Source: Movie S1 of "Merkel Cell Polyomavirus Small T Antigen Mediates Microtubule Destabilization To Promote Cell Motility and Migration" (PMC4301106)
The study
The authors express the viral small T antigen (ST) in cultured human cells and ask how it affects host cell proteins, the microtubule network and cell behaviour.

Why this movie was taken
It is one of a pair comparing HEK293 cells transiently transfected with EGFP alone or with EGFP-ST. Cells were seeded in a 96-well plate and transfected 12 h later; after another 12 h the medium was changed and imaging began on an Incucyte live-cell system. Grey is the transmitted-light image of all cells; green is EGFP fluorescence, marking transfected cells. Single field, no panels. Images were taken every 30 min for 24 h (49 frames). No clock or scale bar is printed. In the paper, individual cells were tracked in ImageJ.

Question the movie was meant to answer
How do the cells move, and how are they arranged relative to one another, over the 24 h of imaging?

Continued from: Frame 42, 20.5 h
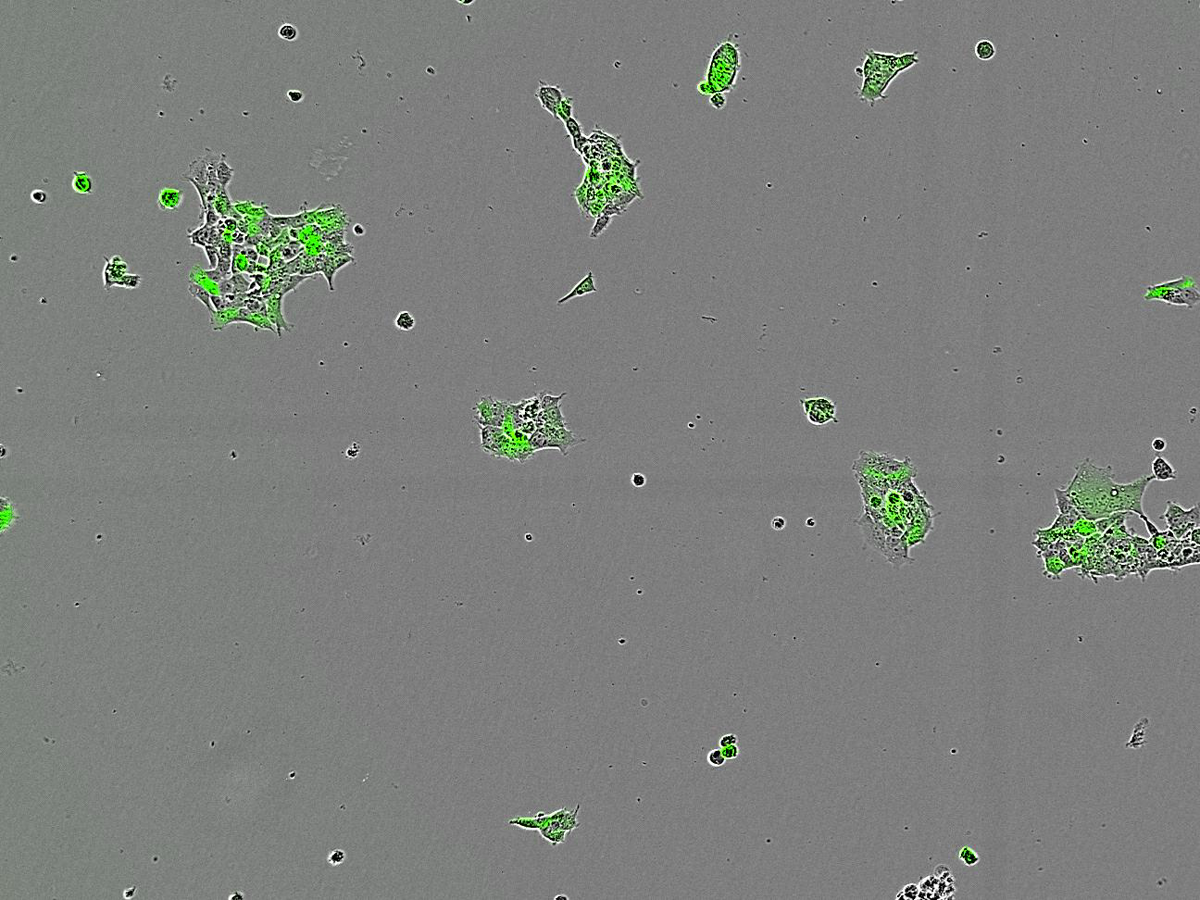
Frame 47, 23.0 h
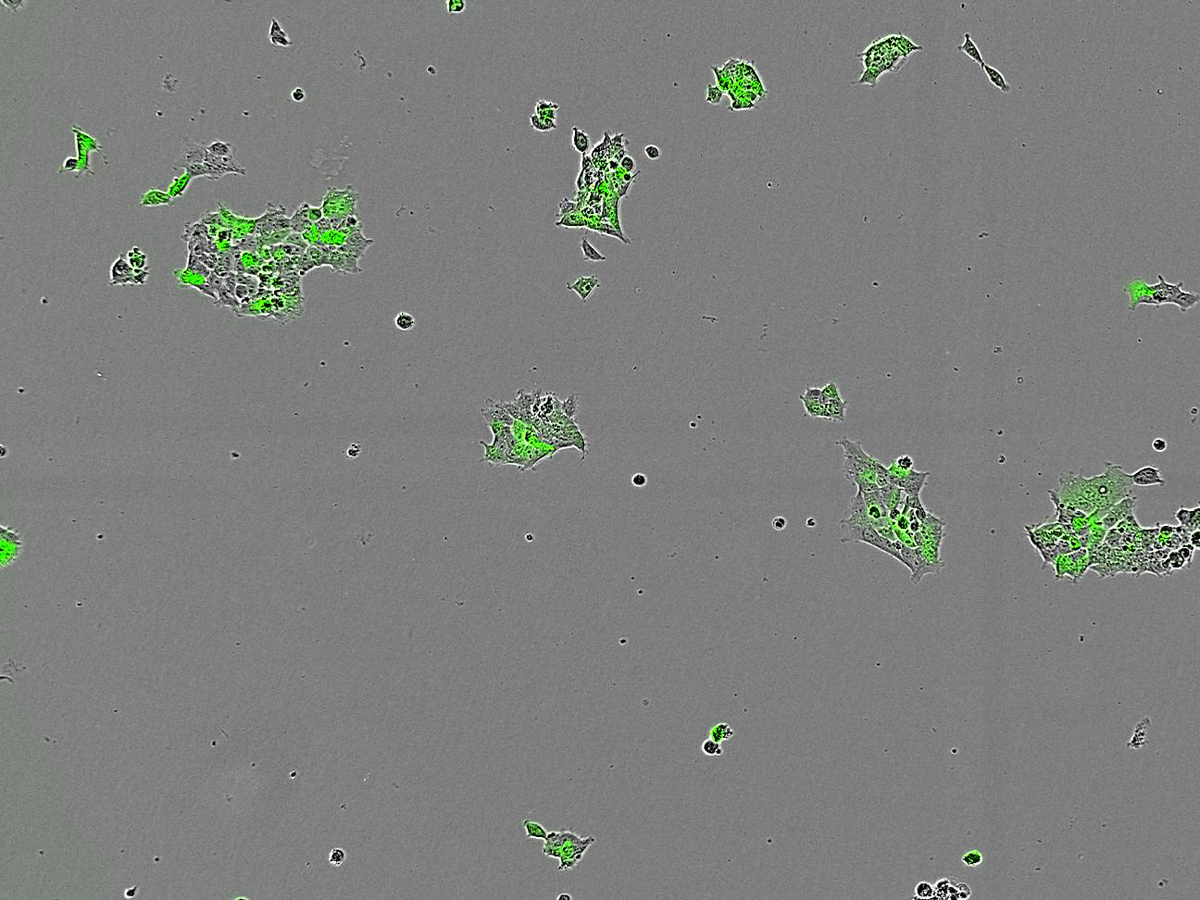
Cells that had rounded up now respread, and some of that rounding was probably mitotic. The small cell that earlier left the upper-right group, round since about 19 h, shows two equal bodies by 21.5 h that become two linked spindle cells by 23 h, so division probably turns this single into a new small group. The far-left pair's member nearer the broad island stays round until 21 h, flattens against the island's arm as one unit, then shows two EGFP-positive bodies by 22 h that elongate end to end by 23 h; division is likely there too, though less clear. The other far-left cell also respreads, against a small dim neighbour.

Traction continues to break links. The broad island's arm thins to a thread by 21.5 h, which parts by 23 h, freeing dim cells now joined to the EGFP-positive pair. The upper cluster's single file snaps by 21.5 h, its end recoiling into a compact group, and by 22 h one cell has left its opposite end and another its side. The main islands stay cohesive and travel little, so rearrangement is mainly by splitting and rejoining.

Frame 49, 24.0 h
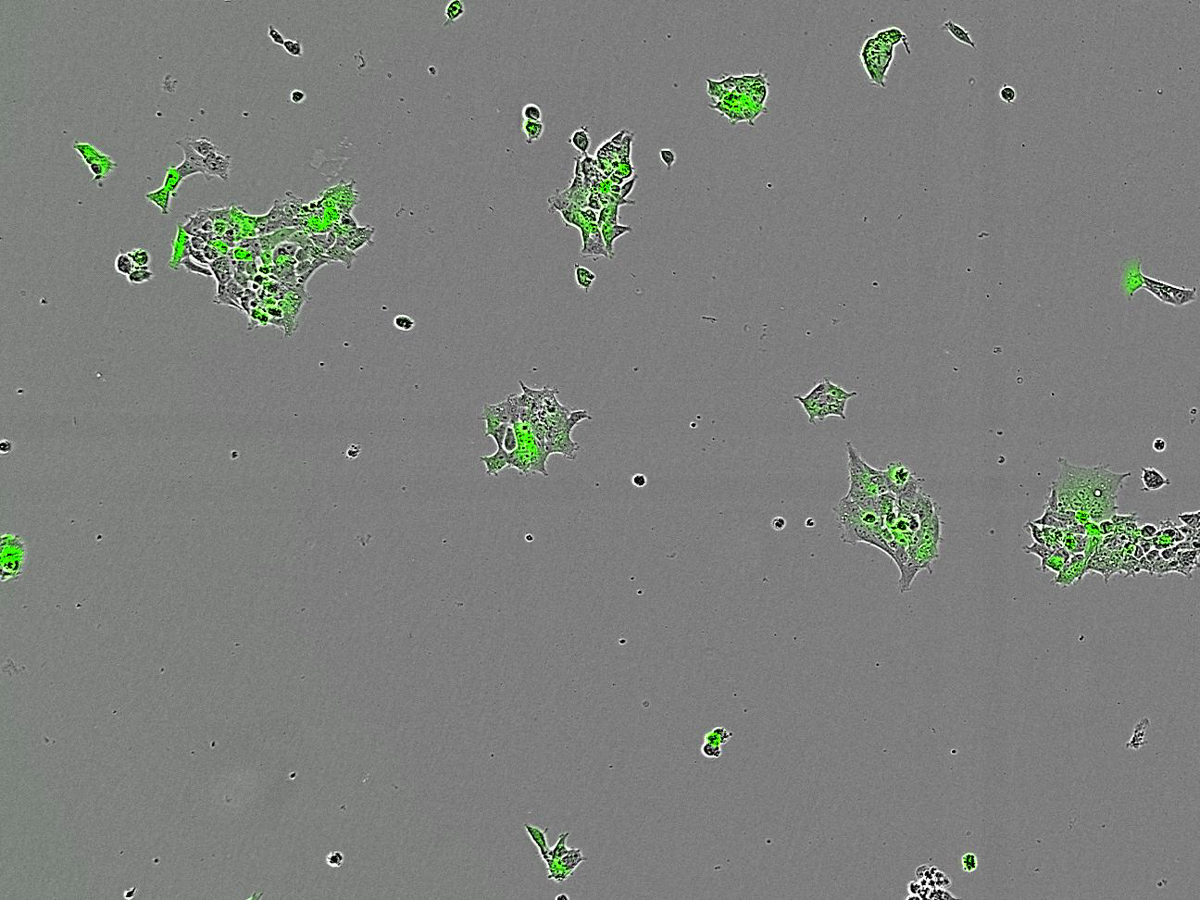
The culture ends as it has behaved since it attached, with cells pulling apart and rejoining locally while the main islands hold together. The two probable sister cells at upper right stretch their link to a thread by 23.5 h and are apart by 24.0 h; one stays spindle-shaped while the other rounds up, so it probably lost its grip as the tension released. A dim single cell touching the thin sheet of the large right-hand cluster lets go and becomes more compact, so that contact is not being stabilised.

Contacts also re-form. The spindle cell below the upper cluster closes the gap and appears to rejoin by 24.0 h, while the EGFP-positive cell beyond it stays separate. A compact round cell on the right-middle cluster shifts onto an EGFP-positive rim cell without flattening. In the broad island, an EGFP-rich rim cell slides along the edge and elongates, so cells can exchange neighbours without leaving.

If this is the EGFP control, its baseline is cohesive islands and short-range wandering. Attributing any difference to small T requires the paired movie and tracking.

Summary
HEK293 cells behave here as small cohesive islands. Probably actin protrusions and integrin adhesions supply traction while cadherin contacts resist it; related 293T cells lacking N-cadherin grow as isolated cells [PMC5936767]. At 0 h, clusters and single cells are compact and poorly spread; by 3-6 h, most clusters grip the plastic and flatten. From then on, islands repeatedly stretch, fold, split and rejoin. The upper cluster is drawn into two lobes by 6 h and has become two islands by 10.5 h. An EGFP-rich aggregate that arrives at about 8.5 h, probably by drifting in, spreads about fourfold into the broadest island, takes in neighbours by 11.5 and 14.5 h and loses an arm by 23 h. Probable divisions by 15 h and around 21.5-22 h add cells. The area covered by cells roughly triples over 24 h, and still more than doubles without the aggregate, mainly by spreading, probably with some division. Most isolated round cells barely move, and one EGFP-negative cluster never spreads as a group. By 24 h, most larger islands are flatter and still cohesive, though the sparse culture has not become an even layer.

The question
The cells mostly wander over short distances and remain grouped. The central island ends about five cell diameters from its start while changing shape and direction, and the right-middle one about six; round singles that could be followed throughout end within about one diameter. Neighbours change by splitting, joining and probable division rather than wholesale scattering: the number of separate cell groups and singles stays nearly constant (about 35-40) while the largest islands expand. EGFP-positive and dim cells share islands and spread together. In the paper's companion movie, clusters break into many small units, with separate units rising from about 30 to 76. Small T is reported to make HEK293 clusters dissociate while EGFP controls stay clustered [PMC6143273], so this movie is very probably the EGFP control. The answer is clear for arrangement but only partial for movement: 30 min intervals, crowded islands and drifting material make individual paths uncertain, there is no scale bar, and one field per condition cannot measure the effect of small T. Display brightness is rescaled during the movie, so EGFP levels cannot be compared directly over time.

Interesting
1. Whole groups sometimes round into smooth ovals and later respread: the upper-right group at 14.5 h (spread by 20.5 h) and the smaller upper island at 20.5 h (spread by 24 h). This could be coordinated actomyosin contraction or shared loss of adhesion. The shape change is clear, its cause unknown; myosin or ROCK inhibition with adhesion imaging would test it.

2. The large right-hand cluster contains a broad, thin, EGFP-dim area without obvious internal borders (14.5-24 h). It could be a giant polyploid or fused cell, or several very flat cells. Confidence is low; nuclear and membrane labels would distinguish these.

3. Islands spread while many isolated round cells stay put. Contact may support spreading or survival, or the singles may simply be damaged. The association is moderately convincing, with clear exceptions. Viability dyes, cadherin blocking and plating matched single cells and clusters would test it.

